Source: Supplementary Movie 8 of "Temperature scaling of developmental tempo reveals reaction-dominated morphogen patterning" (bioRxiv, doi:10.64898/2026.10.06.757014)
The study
The authors raise embryos of the medaka fish (Oryzias latipes) at different temperatures and measure developmental speed, tissue movement, and the production, clearance and diffusion of the signalling proteins Nodal (Squint, Cyclops) and Lefty, which pattern the germ layers.

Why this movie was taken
To measure tissue movement during epiboly at two temperatures, by tracking nuclei at the blastoderm margin. Light-sheet time-lapse of Squint-sfGFP knock-in embryos injected at the one-cell stage with H2A-mCherry mRNA (50 ng/µl), which labels nuclei. Two panels, one embryo each: 28 °C left, 18 °C right. The legend describes H2A-mCherry as magenta, but the frames are greyscale; the signal is presumably H2A-mCherry nuclei, and no separate Squint colour is evident. One image every 2 min for about 2 h; printed clock in h:min, 00:00 to 01:58. Each time point is repeated over several video frames. Scale bar 200 µm. The viewing orientation is not stated.

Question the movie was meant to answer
How do nuclei at the blastoderm margin move during epiboly at 28 °C and at 18 °C, and does their movement differ between the two temperatures?

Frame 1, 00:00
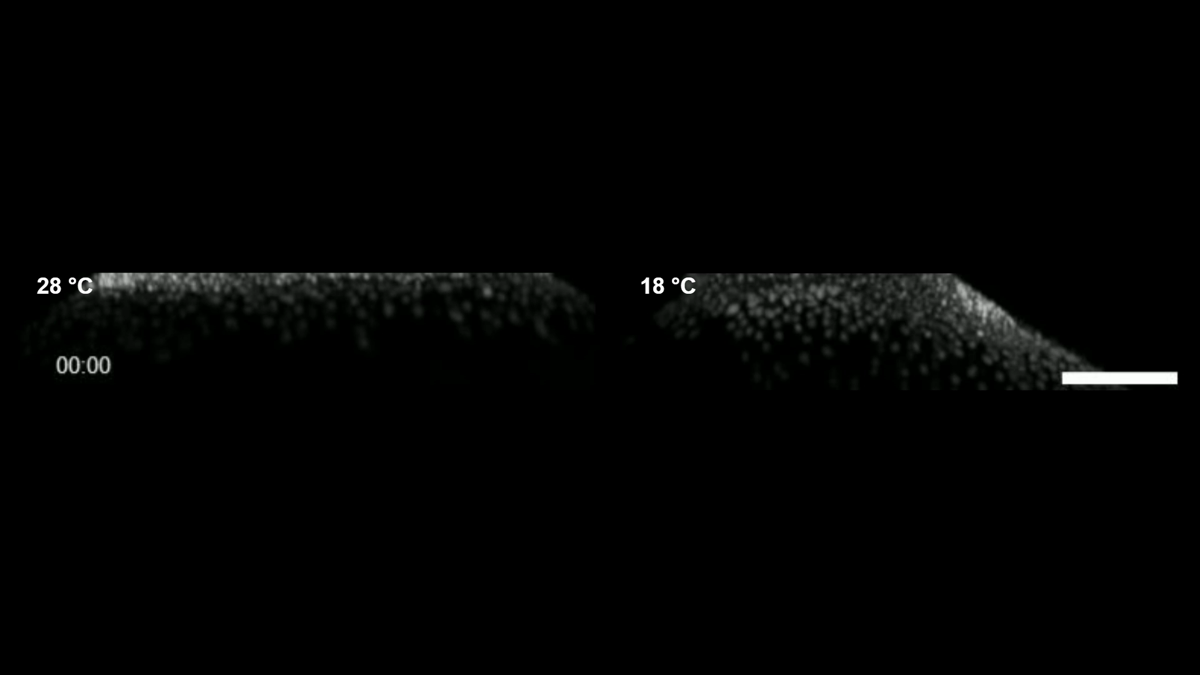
A medaka embryo early in development is a cap of cells, the blastoderm, sitting on one large yolk cell. In fish, three layers make up this system: a thin enveloping epithelium, the deep cells that form the embryo proper, and the yolk syncytial layer, whose nuclei share the yolk cell's cytoplasm beneath and just ahead of the margin. During epiboly the cap thins and spreads over the yolk; in zebrafish, yolk-cell microtubules and an actomyosin band help pull it, while deep cells intercalate. The margin is also where Nodal ligands such as Squint are made and induce mesendoderm, so tissue movement there could carry signal-producing and responding cells along while the gradient forms. Cooling should slow motors, cytoskeletal turnover and the cell cycle, and the movie asks how much that slows marginal movement.

At the start, both embryos already have a populated blastoderm edge. H2A-mCherry nuclei are crowded on one side and thin out into scattered nuclei toward dark, probably uncovered yolk. The scattered ones could be yolk syncytial, enveloping-layer or leading deep-cell nuclei; histone label alone cannot separate them. The 18 °C embryo shows a deeper nuclear field, but view and stage may differ, and one frame gives no speed.

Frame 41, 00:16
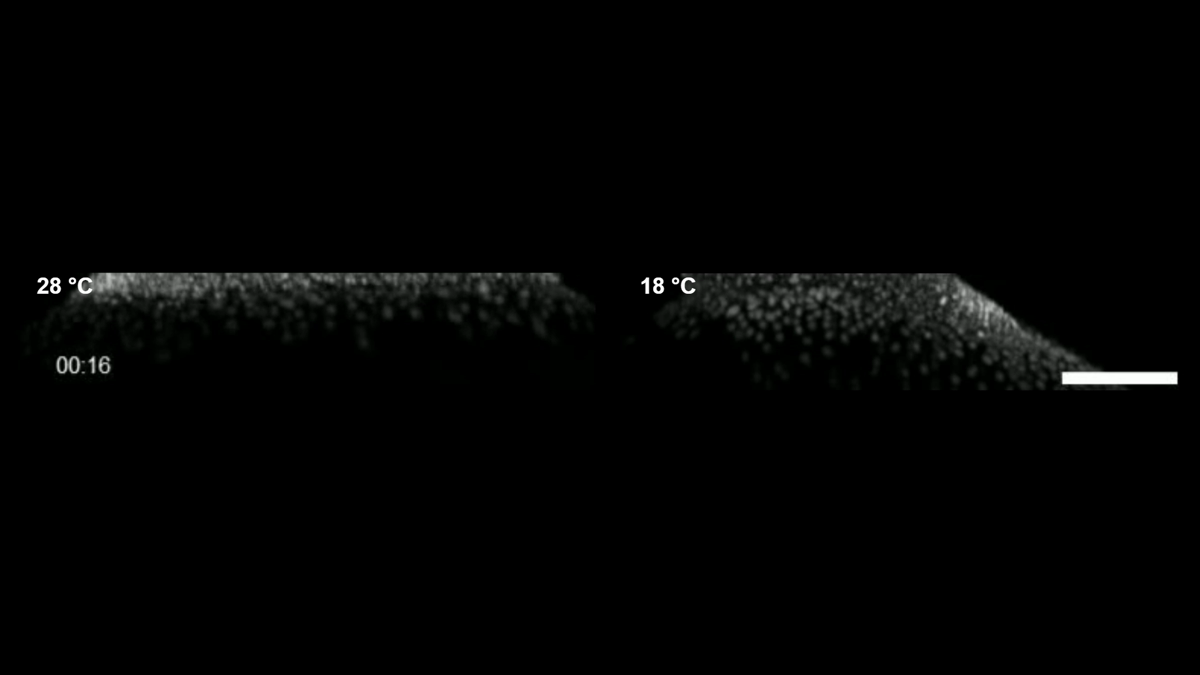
In the 28 °C embryo, the crowded part of the blastoderm is advancing over the yolk. Nuclei there shift yolkward together by about 7-9 µm in 16 min, close to 0.5 µm/min and a little less than one nuclear diameter, and the dense field deepens behind them. The foremost scattered nuclei barely move, at about 0.1 µm/min, which argues against drift of the whole embryo. The crowded cells are therefore closing on, and perhaps sliding past, a slower layer. I would guess that deep cells are spreading by intercalation and migration over or under yolk syncytial or enveloping-layer nuclei, though histone label cannot assign the layers.

At 18 °C the same pattern appears in slow form. Crowded nuclei creep yolkward at about 0.2-0.3 µm/min, or 3-5 µm, while the large scattered nuclei ahead stay still. In this interval, then, the crowded cells differ less than twofold to threefold between the two embryos. One compact nucleus near the dense slope brightens from about 00:06 and stays bright, which would fit condensed chromatin in mitosis or a dying cell.

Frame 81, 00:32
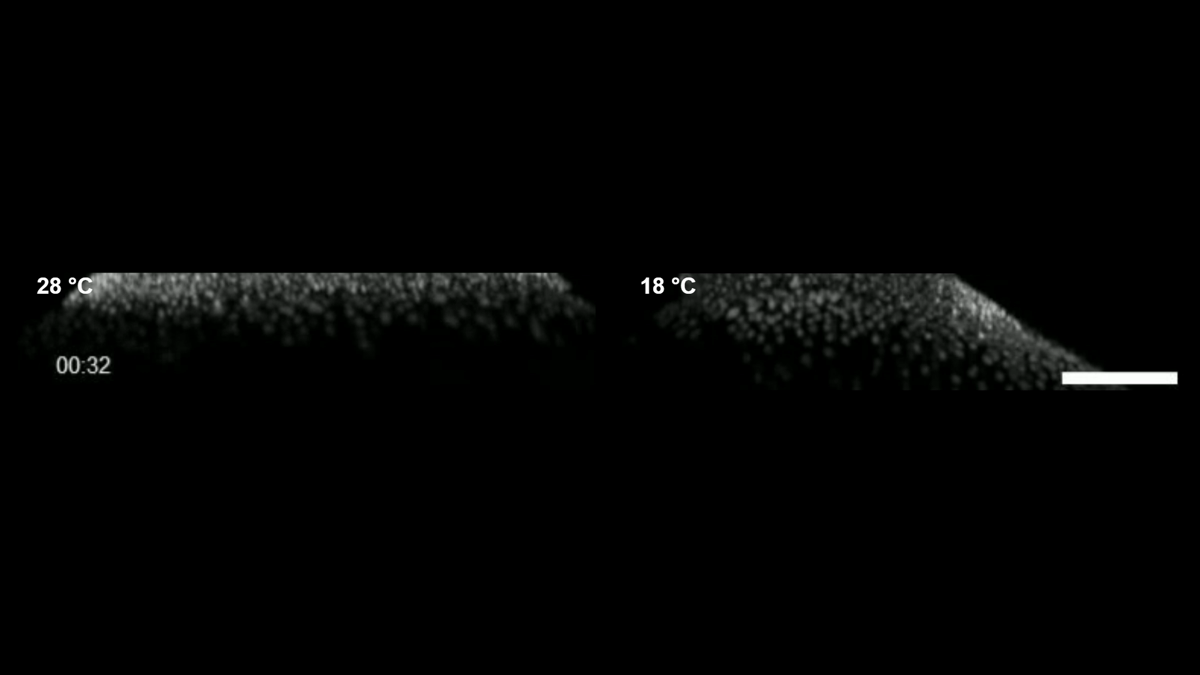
The 28 °C blastoderm speeds up as it advances over the yolk, and its leading cells move as a group. Crowded nuclei now travel about 11-14 µm in 16 min, roughly 0.7-0.9 µm/min against 0.5 before, while a small cluster at the front keeps nearly the same neighbours. The scattered nuclei ahead have begun to creep yolkward too, at about 0.3 µm/min, with the farthest still almost motionless. The crowded cells therefore keep gaining on a slower population that is itself starting to move. Conserved spacing at the front argues against much rearrangement there. Probably the leading cells are carried or pushed forward coherently, with any intercalation farther back, where single nuclei are hard to follow. Such movement would shift signal-receiving cells along with their neighbours, without mixing them.

At 18 °C, crowded nuclei continue a slow yolkward creep of about 5-6 µm, near 0.3-0.4 µm/min, and the scattered nuclei ahead hardly move. The bright compact nucleus noted earlier widens into a short bar from about 00:20 and has faded by 00:28. That fits passing through mitosis, though no daughters are clearly resolved, and loss from the imaged layer is also possible.

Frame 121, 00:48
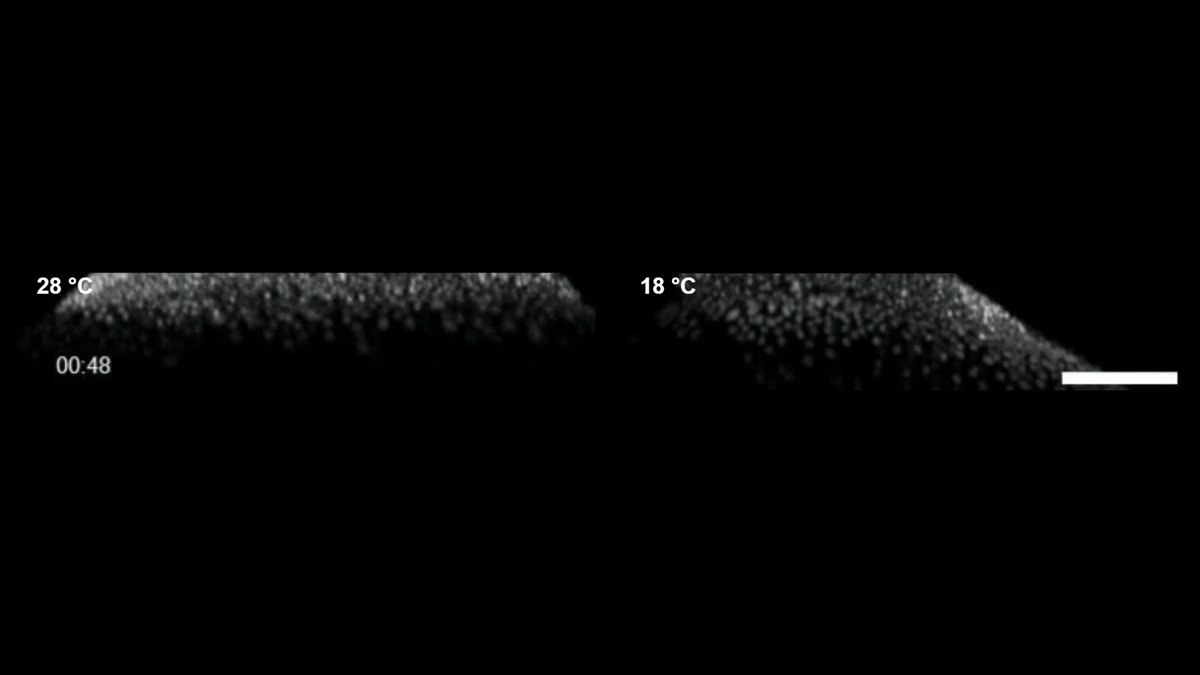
The 28 °C blastoderm keeps spreading at about 0.75-0.9 µm/min. A distinctive leading nucleus moves steadily for about 15 µm in 16 min, without visible pauses or bursts. A steady rate fits continuous traction or pushing better than pulsed contraction, although 2-min sampling would miss fast pulses. The few nuclei around it keep their relative order, so the front moves coherently. The scattered nuclei farther ahead are now clearly moving yolkward as well, at roughly 0.4-0.5 µm/min. They are no fixed backdrop: the layer ahead is being recruited into epiboly while the crowded cells still gain on it.

At 18 °C, crowded nuclei creep another 4-7 µm yolkward, and the large nuclei ahead move about 1 µm. On the dense slope, one small nucleus brightens into a streak at 00:36-00:40, appears as two spots about 11 µm apart at 00:42, and dims by 00:44. That sequence resembles a cell separating its chromosomes, so division probably continues in the cold, though the daughters cannot be followed in the crowd.

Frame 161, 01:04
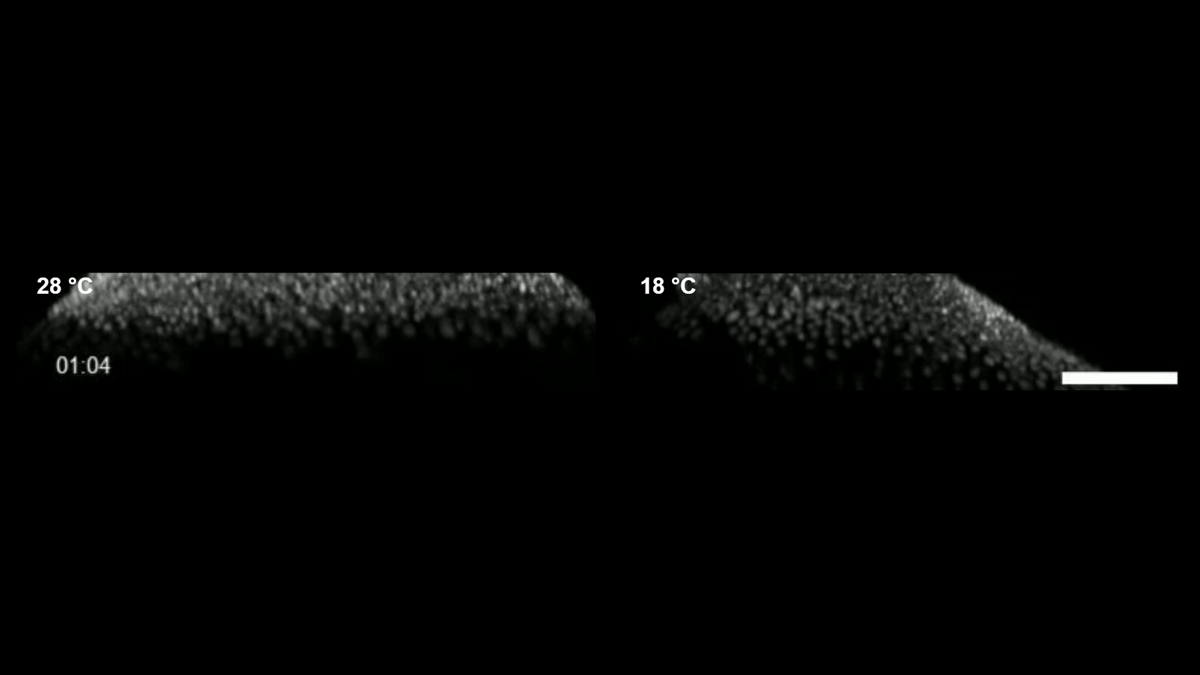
The 28 °C blastoderm continues to spread over the yolk as a coherent front. Three neighbouring leading nuclei move about 15 µm together in 16 min, about 0.9 µm/min, and the crowded field behind them advances by a similar amount. Their spacing barely changes, so this part of the margin is carried forward with little local neighbour exchange. Toward both sides of the embryo, crowded cells begin to diverge sideways as they descend. The fainter nuclei ahead now travel about 10 µm in the same time, roughly 0.6 µm/min. The two populations therefore move the same way at different speeds, with the crowded cells catching up. If the faint nuclei are yolk syncytial, this would fit zebrafish, where such nuclei also migrate yolkward during epiboly (PMC12912265); enveloping-layer nuclei remain possible.

At 18 °C, crowded nuclei creep about 4-6 µm yolkward and the large nuclei ahead about 1 µm. One compact nucleus on the dense slope becomes very bright between about 00:50 and 01:00, while shifting about 11 µm, mostly sideways away from the slope. A second condensing, rounding cell is one explanation, a dying cell another.

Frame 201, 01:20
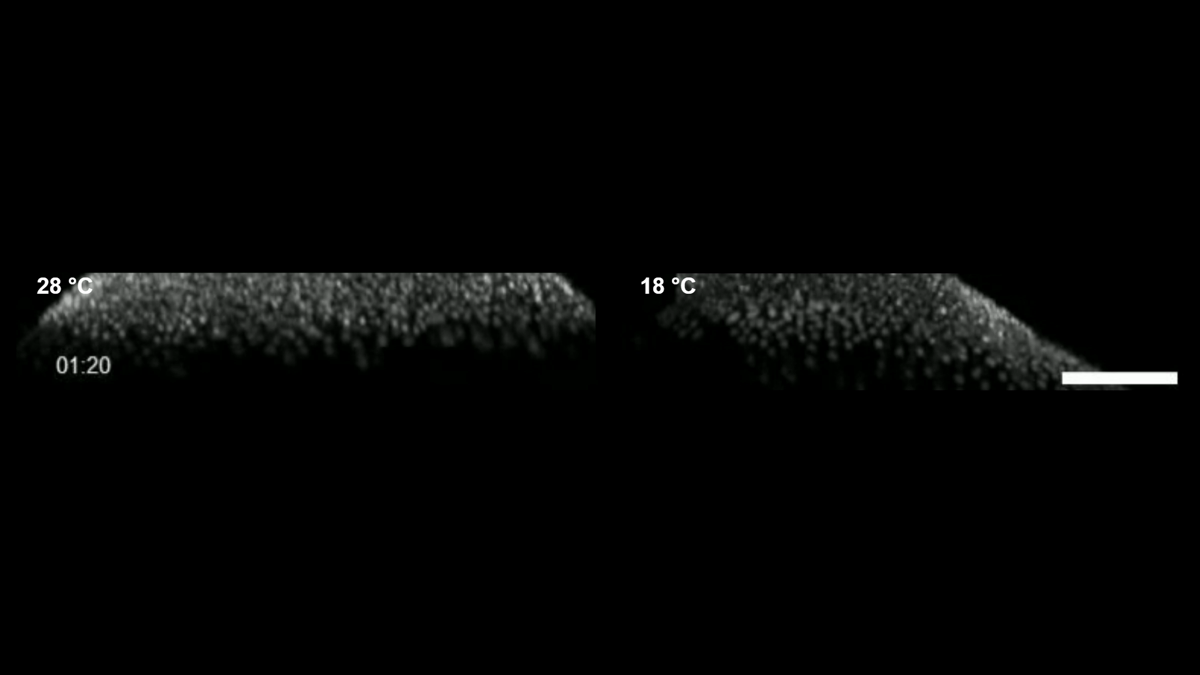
The 28 °C blastoderm spreads yolkward at about 1 µm/min, and at the embryo's sides its margin keeps fanning out. Three leading nuclei near one side travel roughly 15-17 µm in 16 min without an evident pause. The one closest to the side moves most sideways, so the distance across the trio widens. The crowded cells at both sides likewise advance down the curved flanks. Such divergence is expected when a cap covers a sphere above its equator, because the margin's circumference must grow, although projection of a curved surface could produce part of it. Simple tipping of the whole embryo toward the yolk side would not by itself spread cells sideways, so part of the motion is real spreading. The trio's order is preserved, so cells probably spread apart or flatten here without exchanging places. The faint nuclei ahead now move at about 0.8 µm/min, so the front gains on them by only a few micrometres.

At 18 °C, crowded nuclei creep 3-5 µm yolkward, some near the slope drift outward at about 0.2 µm/min, and the large nuclei ahead remain almost in place.

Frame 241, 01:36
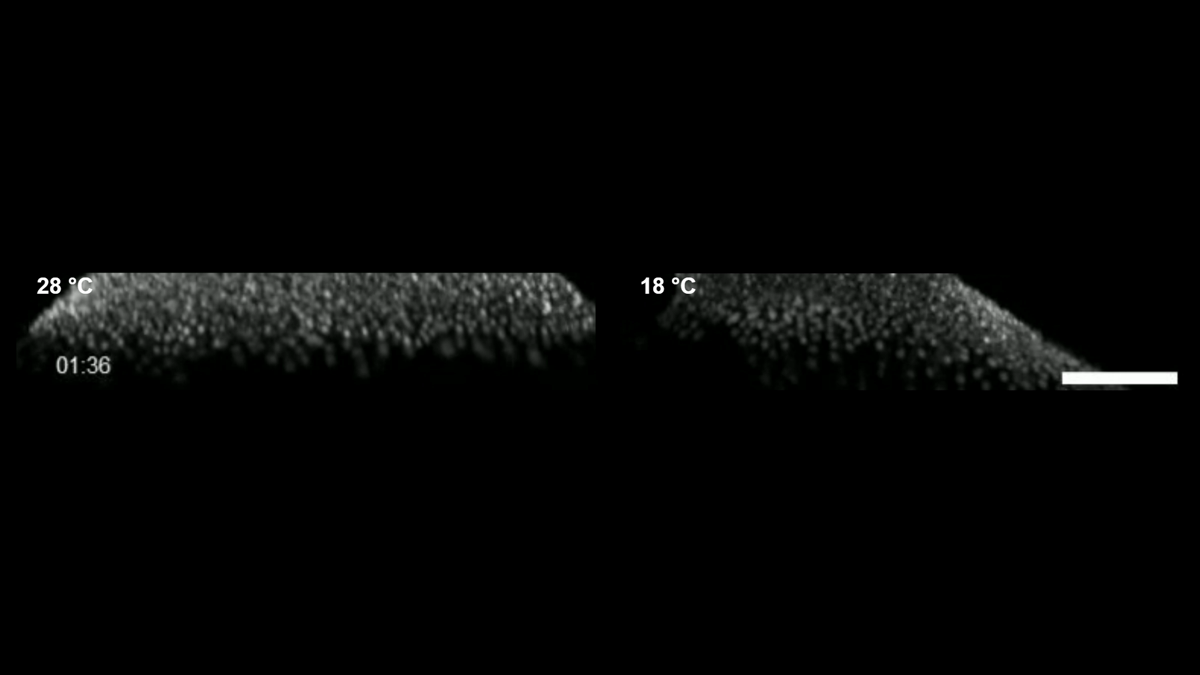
The 28 °C blastoderm keeps spreading, and its cells follow diverging paths over the yolk's curved surface. At one side of the embryo, the outermost cells move down the flank by about 20 µm in 16 min, with more sideways than yolkward movement. Leading nuclei farther in move about 15-18 µm, mostly yolkward, and keep their order. At about 1.1 µm/min, the crowded cells behind the front are now more than twice as fast as in the first 16 min. The rise has been gradual over successive intervals, so the acceleration looks real, although a slow roll of the embryo could add to it.

The crowded front has nearly reached the faint nuclei, which move ahead of it at about 0.9 µm/min. The speed difference persists but is small, so the layers now advance almost together. That fits layers that slide somewhat and are also mechanically linked; the blurred leading nuclei are probably yolk syncytial, though their layer remains unproven.

At 18 °C, crowded nuclei creep 3-5 µm in the same time, without any comparable speeding up, and stay beside nearly the same neighbours.

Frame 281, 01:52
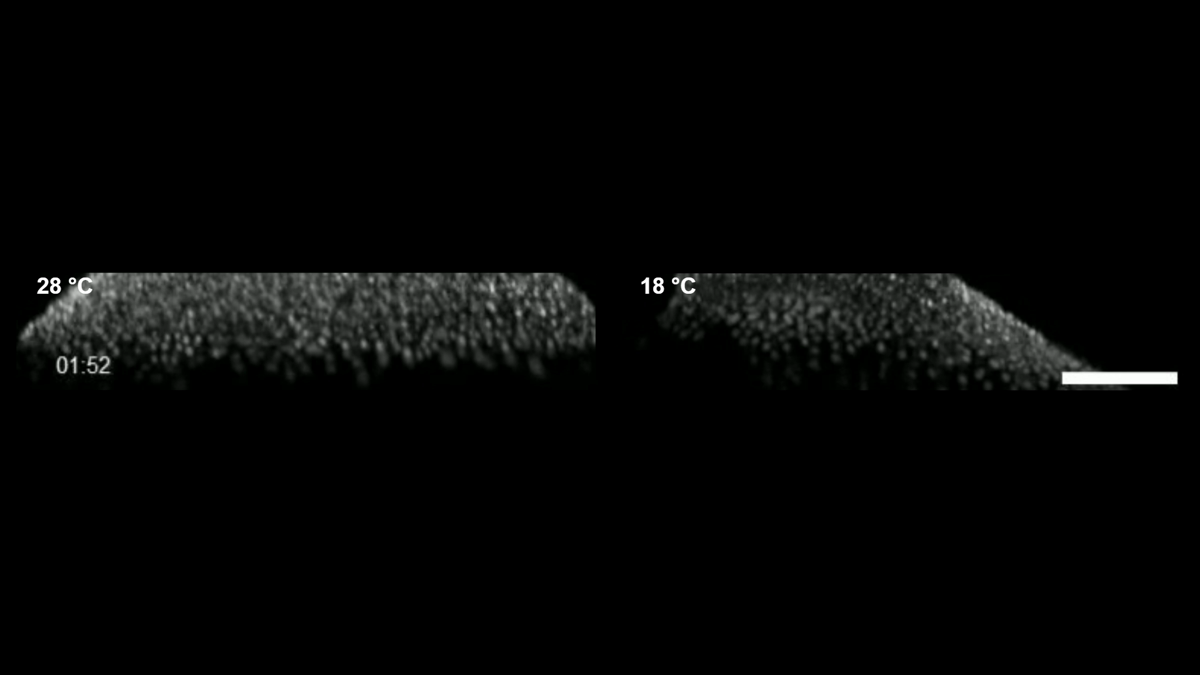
The 28 °C blastoderm keeps spreading around the yolk and down the embryo's sides. The outermost cells travel down the flanks at about 1.0-1.3 µm/min, while front nuclei just inside them move roughly 14-19 µm in 16 min, mostly yolkward. Both largely hold their order, so the sides still fan out without evident neighbour exchange. Small bright nuclei now overlap the large faint ones at the front in projection. Those large nuclei advance too, at about 0.8-1.0 µm/min. Overlap in projection with a small difference in speed suggests two layers, probably deep cells and yolk syncytial nuclei, with the deep cells catching up while both are carried yolkward.

At 18 °C, crowded nuclei shift about 2-4 µm, roughly 0.15-0.25 µm/min, and the foremost nuclei about 1 µm, so the advance is several-fold slower in this pair of embryos. Near the slope, a second compact bright nucleus appears beside an existing one at 01:46 and has dimmed by 01:52, while the first stays bright. The two do not move apart and no parent splits, so they are more likely neighbours with condensed chromatin than daughters of one division.

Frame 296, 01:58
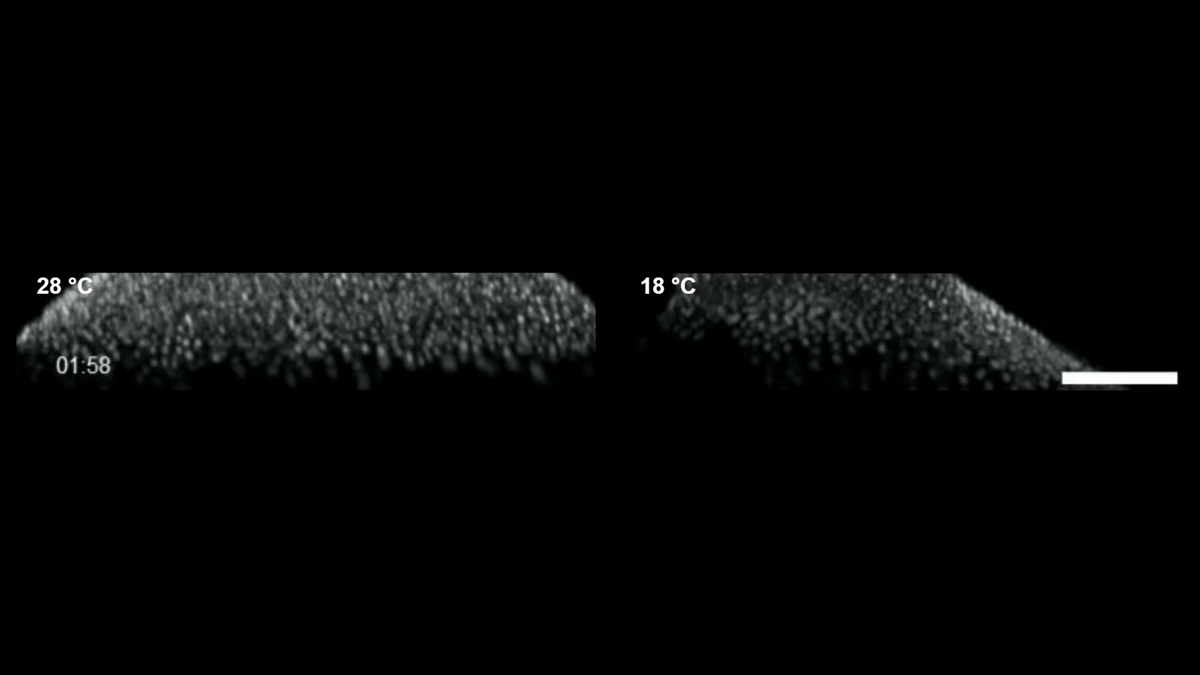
The 28 °C blastoderm is still spreading as the movie ends. On its flanks, marginal nuclei travel about 6-12 µm in 6 min, and those nearer the middle about 6 µm. Flank speeds of 1-1.9 µm/min vary too much over so short an interval to show a further rise. The large faint nuclei at the front now move at about 1 µm/min, as fast as the crowded cells just behind, so the two populations, probably deep cells and yolk syncytial nuclei, are advancing together.

At 18 °C, movement within 6 min is about 1 µm, at the limit of what these images resolve. Summed over the whole movie, crowded nuclei that began in view covered roughly 100 µm at 28 °C but about 20-25 µm at 18 °C. The early embryonic cell cycle of several ectotherms slows about 2.8-fold per 10 °C (PMC12394406), so a fourfold gap is somewhat larger, and stage or view may contribute. In this pair, cold greatly reduces transport of marginal cells, leaving them longer beside the same neighbours. Effects on Nodal itself are not visible.

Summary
Epiboly spreads the blastoderm over the yolk cell. In zebrafish, the yolk cell's actomyosin band helps pull the attached edge (PMC12912265) while deep cells rearrange and thin the cap, so marginal cells move relative to the yolk and may carry Nodal-producing or responding cells with them. At 28 °C, crowded marginal cells advanced together throughout and accelerated, from about 0.5 µm/min in the first 16 min to about 1.1 µm/min after 01:20, largely keeping their order. From about 00:48 both flanks fanned out, reaching about 1.0-1.4 µm/min, as expected on a curved yolk, although projection contributes. The sparse nuclei ahead were nearly still at first, then joined in, from 0.1 to about 1 µm/min. At 18 °C the crowded nuclei also moved yolkward, but only at about 0.15-0.4 µm/min and without speeding up, while the large nuclei ahead hardly moved.

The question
The movie answers partly. Marginal nuclei at both temperatures move collectively yolkward, and the movement clearly differs in this pair: crowded nuclei that began in view covered roughly 100 µm in two hours at 28 °C and about 20-25 µm at 18 °C. The ratio depends on when and where it is taken. Among the crowded cells farthest from the front it is below twofold in the first 16 min and about fourfold late, because only the 28 °C embryo accelerates. The exact temperature effect is therefore uncertain: there is one embryo per temperature, stage and view may not match, the surface is curved, and a slow roll of either embryo cannot be excluded. The early 28 °C pattern, crowded cells moving behind nearly still leading nuclei, resembles the whole 18 °C record. This would fit the cold embryo following the same path more slowly, but does not prove it. Nodal signalling is not shown.

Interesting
First, crowded cells at 28 °C closed on sparse leading nuclei that started still and were later carried along at nearly the same speed. These are probably deep cells catching up with yolk syncytial nuclei: in another movie of this study, Squint-sfGFP marks the edge of the crowded cells, with scattered nuclei on exposed yolk ahead of it. In zebrafish, uncovered nuclei in that position belong to the external yolk syncytial layer (PMC12132318). Confidence is moderate; enveloping-layer nuclei remain possible. Separate labels for yolk syncytial nuclei and deep-cell membranes, imaged in depth, would decide.

Second, the fourfold gap in distance may reflect stage more than temperature, if epiboly normally starts slowly and then accelerates once the yolk cell's layer begins to move. Alternatively, cold might especially impair yolk microtubules or contractility. Confidence is low. Stage-matched replicates, temperature shifts within one embryo and yolk cytoskeleton imaging would test this.

Third, single compact nuclei on the 18 °C slope brighten for about 10-20 min and then fade, and one appears to split at 00:36-00:44. Cells there probably keep dividing while spreading is slow. Confidence is low to moderate, since dying cells also condense. A membrane marker and faster imaging at higher magnification would separate these.

